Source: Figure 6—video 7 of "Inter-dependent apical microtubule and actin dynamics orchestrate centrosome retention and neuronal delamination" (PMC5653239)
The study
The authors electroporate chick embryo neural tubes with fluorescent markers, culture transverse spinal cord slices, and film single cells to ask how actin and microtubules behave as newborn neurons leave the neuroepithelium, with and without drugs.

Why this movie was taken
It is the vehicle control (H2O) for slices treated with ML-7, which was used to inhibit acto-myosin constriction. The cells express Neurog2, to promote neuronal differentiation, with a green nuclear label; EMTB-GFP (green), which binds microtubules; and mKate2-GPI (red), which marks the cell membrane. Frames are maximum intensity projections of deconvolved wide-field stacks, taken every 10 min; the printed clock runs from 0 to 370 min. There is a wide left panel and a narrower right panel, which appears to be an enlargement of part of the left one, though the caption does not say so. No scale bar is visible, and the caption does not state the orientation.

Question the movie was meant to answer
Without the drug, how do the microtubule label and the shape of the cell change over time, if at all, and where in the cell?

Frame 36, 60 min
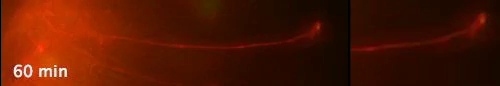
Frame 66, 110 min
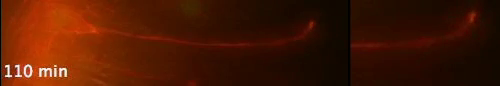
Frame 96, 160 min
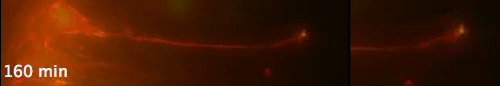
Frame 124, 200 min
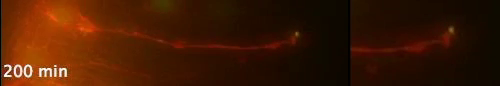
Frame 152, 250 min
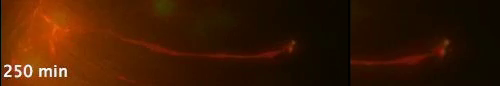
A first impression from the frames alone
Subapical narrowing that refills at least once before the final separation. The link below the tip dims and narrows at about 70-100 min and relaxes by 110 min, then narrows at 240-250 min and refills by 260-270 min. Only the later gap, from 300 min, leads to withdrawal. Repeated failed constrictions would suggest pulsed contraction with a threshold or checkpoint, perhaps junction loss or relocation of the centrosome, since the spot changes sides between the last reversal and separation. Tilt and focus can imitate necks.

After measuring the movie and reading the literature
Link below tip refills once before shedding
In one chick newborn neuron the thread just below the tip dimmed twice and truly brightened again once before the tip was shed, but whether it had been squeezed, or only slanted out of focus, could not be tested.

Newborn spinal cord neurons shed the tip of their apical process. The first reader proposed repeated failed constrictions below the tip. The tests that would settle this could not be made: there is no myosin label, no depth stack, no usable ML-7 comparison, and my width measure cannot see even the obvious final gap narrow. Whether the link thins is unknown.

What is seen comes from one cell. The link 13-16 pixels from the tip dims in two runs of three time points, 80-100 and 220-240 min. Only one of the two refills holds up. At 110 min mean link signal stays at 21 while the shaft beside it falls from 35 to 21, though integrated link signal rises from 162 to 203. At 250 min the link brightens 2.2-fold while other equal windows change by at most about 1.3-fold. After correcting a tracking error the left panel shows the same rise, smaller; it is the same recording.

My first draft called the dimming an artefact. Equal windows speak against that: dips concentrate near the tip, 6, 8 and 5 of 26 time points in the first three windows, then 0, 0, 2, 1 and 0. Depth still matters, since the far shaft recovers up to 3.5-fold at 170 min and sections are 1.5 um apart, but it does not readily explain the local rise.

The green spot changes too. One main spot becomes two at 240 min, just before the refill, and the basal one dominates by 290 min. The later gap lies about 5 pixels from the distal spot, so it may not be the same neck; straightening could shift this distance.

The likeliest account is basal movement of subapical material with straightening of the kink. The paper describes constriction followed by basal centrosome movement, and Fig 8-video 1 shows a centrosome ending basal to the final neck. In that movie I also see, by eye, a gap that closes before the last constriction, but my measurement did not confirm it. That makes one possible repeat in five movies.

Fig 6D' shows this cell but skips both episodes, and Fig 8A skips 30-40 min. Mouse epiblast cells are known to constrict in ratcheted pulses before leaving. What is left as new is one local refill in one cell. Pulsed contraction or a checkpoint is not established; finely sectioned imaging with a myosin reporter in several cells would test it.

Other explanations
1. Reversible constriction, one or more attempts (about 20%). For: local doubling in one cell, two sustained dim runs, a possible by-eye repeat, ML-7 stops most cells initiating constriction. Against: first refill not clear; final gap at another projected distance; thinning and myosin untested. Pulsing or a checkpoint cannot rest on 1 confirmed refill.
2. Depth, tilt or bending alone (about 15%). For: 1.5 um sections, large far-shaft recovery at 170 min. Against: the 250 min rise is confined to the link.
3. Reshaping of lateral subapical protrusions (about 10%). For: flare at the kink; such protrusions are known in chick endfeet. Against: only a few pixels, not seen en face.
4. Compression: not excluded as a contributor. Copied frames (within-time-point SD 0.06) give no noise estimate.

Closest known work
Nearest opened: PMC5653239 (source): same cell and process, constriction then basal centrosome movement and abscission. Left as new: in one cell, a local membrane refill before separation.
PMC10171865 (opened): mouse epiblast cells constrict in 2-4 ratcheted pulses before ingression. Same: pulsed constriction before leaving. Differs: en face junction area, other tissue, little expansion.
PMC8995095 (opened): chick subapical lateral protrusions, withdrawn before delamination. Differs: no neck cycles in passages read.
PMC7252506 (opened): abscission and cilium reassembly; no reversal in passages read.
PMC5945229 (opened): apical area shrinks before delamination; fixed time points.
PMC7892903 (opened): review, no pulsing in passages read.
PMC4066580: unavailable, a gap in the search. PMC7403717: abstract only.

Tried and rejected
Width as evidence against narrowing: rejected, it fails on the visible final gap. Unequal shaft and neck windows: replaced by equal windows. Left-panel failure to repeat: traced to a tracking jump and corrected. A check stopped with an error after 330 min. Whole-field focus jump: sharpness changes smoothly at 100-110 and 240-250 min. ML-7 tracking unreliable. Fig 8-video 1 column measure did not confirm the by-eye cycle. Positive control for the intensity-ratio measure: it finds the visible final gap, 0.30 at 330 and 0.15 at 340 min.

